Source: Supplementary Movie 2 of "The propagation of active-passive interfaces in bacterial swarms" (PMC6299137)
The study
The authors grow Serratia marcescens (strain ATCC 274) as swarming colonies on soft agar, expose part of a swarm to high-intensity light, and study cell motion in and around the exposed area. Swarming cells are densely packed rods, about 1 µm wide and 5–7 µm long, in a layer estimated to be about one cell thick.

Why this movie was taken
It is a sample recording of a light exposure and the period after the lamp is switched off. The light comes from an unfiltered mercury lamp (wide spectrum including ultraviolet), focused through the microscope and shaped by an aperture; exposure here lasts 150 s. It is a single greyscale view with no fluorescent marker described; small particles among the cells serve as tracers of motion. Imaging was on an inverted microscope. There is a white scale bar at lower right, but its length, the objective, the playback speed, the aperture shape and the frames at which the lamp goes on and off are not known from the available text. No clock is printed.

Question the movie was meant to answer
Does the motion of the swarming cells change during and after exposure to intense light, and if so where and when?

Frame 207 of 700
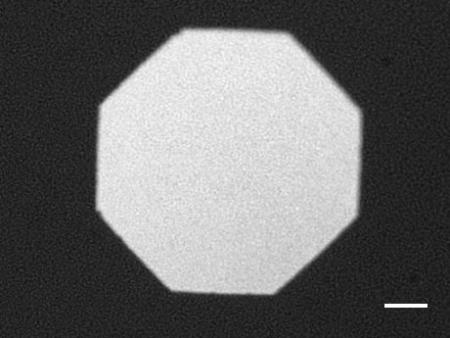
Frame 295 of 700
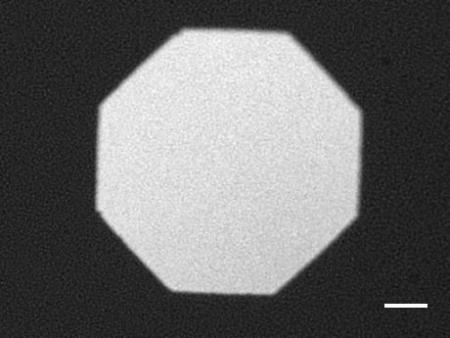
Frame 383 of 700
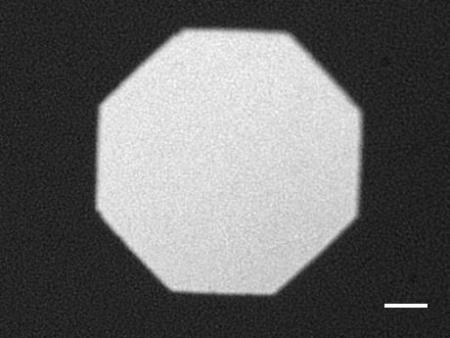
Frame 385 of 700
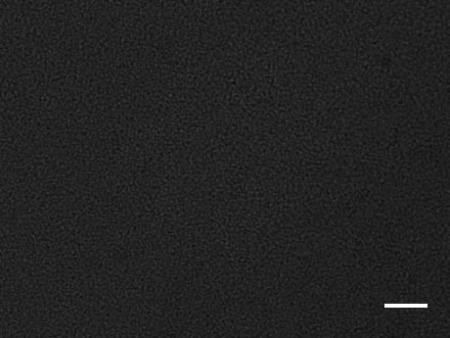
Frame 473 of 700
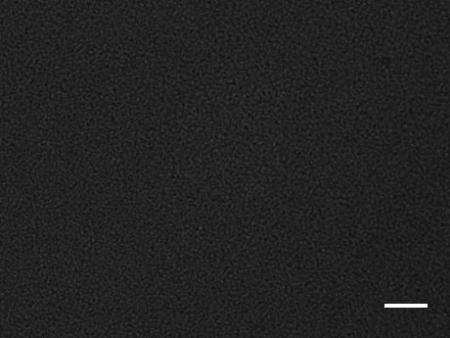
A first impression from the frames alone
The arrested domain stops growing short of the light's edge while the lamp is still on. The area holding more than half its pattern levels off at a little over 80% of the patch inside its rim, leaving a partly mobile belt about half to one scale-bar length wide. If cells stayed put and light alone set arrest, the domain should fill the lit patch. Inference: light stopping cells is balanced by active neighbours removing stopped cells or bringing in fresh ones, so the belt width could measure how far swarm mixing penetrates during the time needed to disable a cell. Weaker light near the edge is an alternative, and the outermost rim was hard to judge against the bright edge.

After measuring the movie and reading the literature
Light-stopped bacterial patch stays smaller than the light
In one recording, strong light stopped swarming bacteria only inside a patch tens of micrometres smaller than the light, and that patch shrank on every side once the lamp went off; the authors already say in the movie legend that it stays slightly smaller than the light, and the cause is still untested.

The cause of the belt cannot be tested on these files. There is one exposure, at one intensity, with one aperture, and the camera does not see the ultraviolet. What follows separates what is seen from what is inferred.

SEEN. If light alone fixed which Serratia cells stop, the whole lit patch should freeze. I measured how well the cell texture persists over 0.85, 2.5 and 6.8 s. The frozen core scores about 0.93 and the unlit swarm well outside under 0.1. Late in the exposure, persistence falls gradually towards the rim and reaches half its core value 26, 37 or 45 µm inside the edge. A belt wider than 18 µm is present in 13, 14 and 16 of 16 sectors at the three time scales; the exceptions are at the top and upper right. So the belt is real on most sides, but it is a graded zone without a fixed width. The first reader's '80%' becomes 65% or 55% at longer lags. Growth slows strongly, yet the front still advances in 4 to 9 of 16 sectors near the end. A true halt is not shown.

The visible light edge is sharp: 95% of its local plateau within 10 µm in all 16 sectors. Arrest begins deep in the patch at 73-75 s and reaches shallower zones after 100 s. When the lamp goes off, the front moves inward in 14, 16 and 16 of 16 sectors, and keeps moving in all 16, settling at 0.5-0.75 µm/s, close to erosion speeds the paper plots.

INFERRED. The neighbours can erode the patch, so a balance between light damage and exchange with the unlit swarm is my best reading, at about 50%. Against it: the belt is wider on the dimmer side; the same sides erode first in the dark, so light and swarm direction are entangled; growth may simply be unfinished; stopped cells may only be shaken, as tracers near the interface are; and some cells may recover within 5 s of switch-off, inflating the first loss. The paper's other exposures cannot settle it, because their octagon sizes do not agree between plots.

NOVELTY. The movie's own legend says the passive region reaches a quasi-equilibrium size slightly less than the exposure. The nearest outside paper I opened shows light patterns blurred by cells moving during a slow response, in dilute E. coli. What is left is modest: the belt's graded width, arrest time by depth, and the sharp visible edge, from a single recording. No other opened movie shows the lamp on.

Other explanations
A. Uneven light, especially unseen UV blur or vignetting (0.2 alone): for, belt wider and arrest later on the dimmer side (r=-0.61 to -0.74; partial r=-0.49); against, visible edge is sharp in 16 of 16 sectors and the visible gradient is about 10%. Not excluded.
B. Unfinished growth (0.15 alone): for, front still advancing in 4-9 of 16 sectors; against, growth slowed about four-fold or more at threshold 0.5. Not excluded.
C. Stopped cells shaken but not replaced (0.1): Fig. 4a legend says trapped tracers begin to fluctuate when the interface is about one flow length away. That would give a graded, lag-dependent belt without exchange. Texture persistence cannot tell shaking from replacement.
D. Temporary stopping with recovery within about 5 s of lamp-off (Supplementary Note 1): may inflate the fast loss just after frame 385 (0.9-3.2 µm/s, few points). Compatible with the main reading, and weakens the switch-off evidence.
E. Swarm anisotropy: sides that arrest late are lost first in the dark (partial r=-0.67); Supplementary Fig. 5 shows direction-dependent erosion. Explains lopsidedness only.
F. Artefact (under 0.05): window 6 px against 28-49 px; two normalisations agree; belt persists with no bright edge.

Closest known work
PMC6299137 (source, opened): same movie, the smaller-than-light domain and later erosion stated in the legend. Left over: a width (26-45 µm by lag), its gradual shape, arrest time by depth, and the sharp visible-light edge.
PMC6092124 (Dynamic density shaping of photokinetic E. coli, passages opened): nearest outside paper; cells that move during a slow light response (35 s) blur the projected pattern. Differs: dilute swimmers, reversible speed control, no jamming or lasting arrest.
LEAD ONLY, from memory, not found by search and not opened: a 2019 follow-up by the same group, 'Quenching active swarms', recalled as reporting that the quenched region grows and saturates near the lit area and modelling the escape of exposed cells. If right, little is left as new.

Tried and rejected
Outer 16 px in the light: rejected, fixed aperture edge scores 0.5-0.7. Normalising by the post-light mean: imprints the frozen pattern on earlier frames (0.15 at centre). Saturating fits: plateau from 0.55 to above 1 by threshold and lag, so no plateau is claimed. Sector test to separate light from swarm direction: same axis, cannot separate. Comparing with the paper's brighter exposures: dropped as support because octagon radius differs between Fig. 2d and Supplementary Fig. 4b. A guessed PMC id for the follow-up was a root-growth paper.

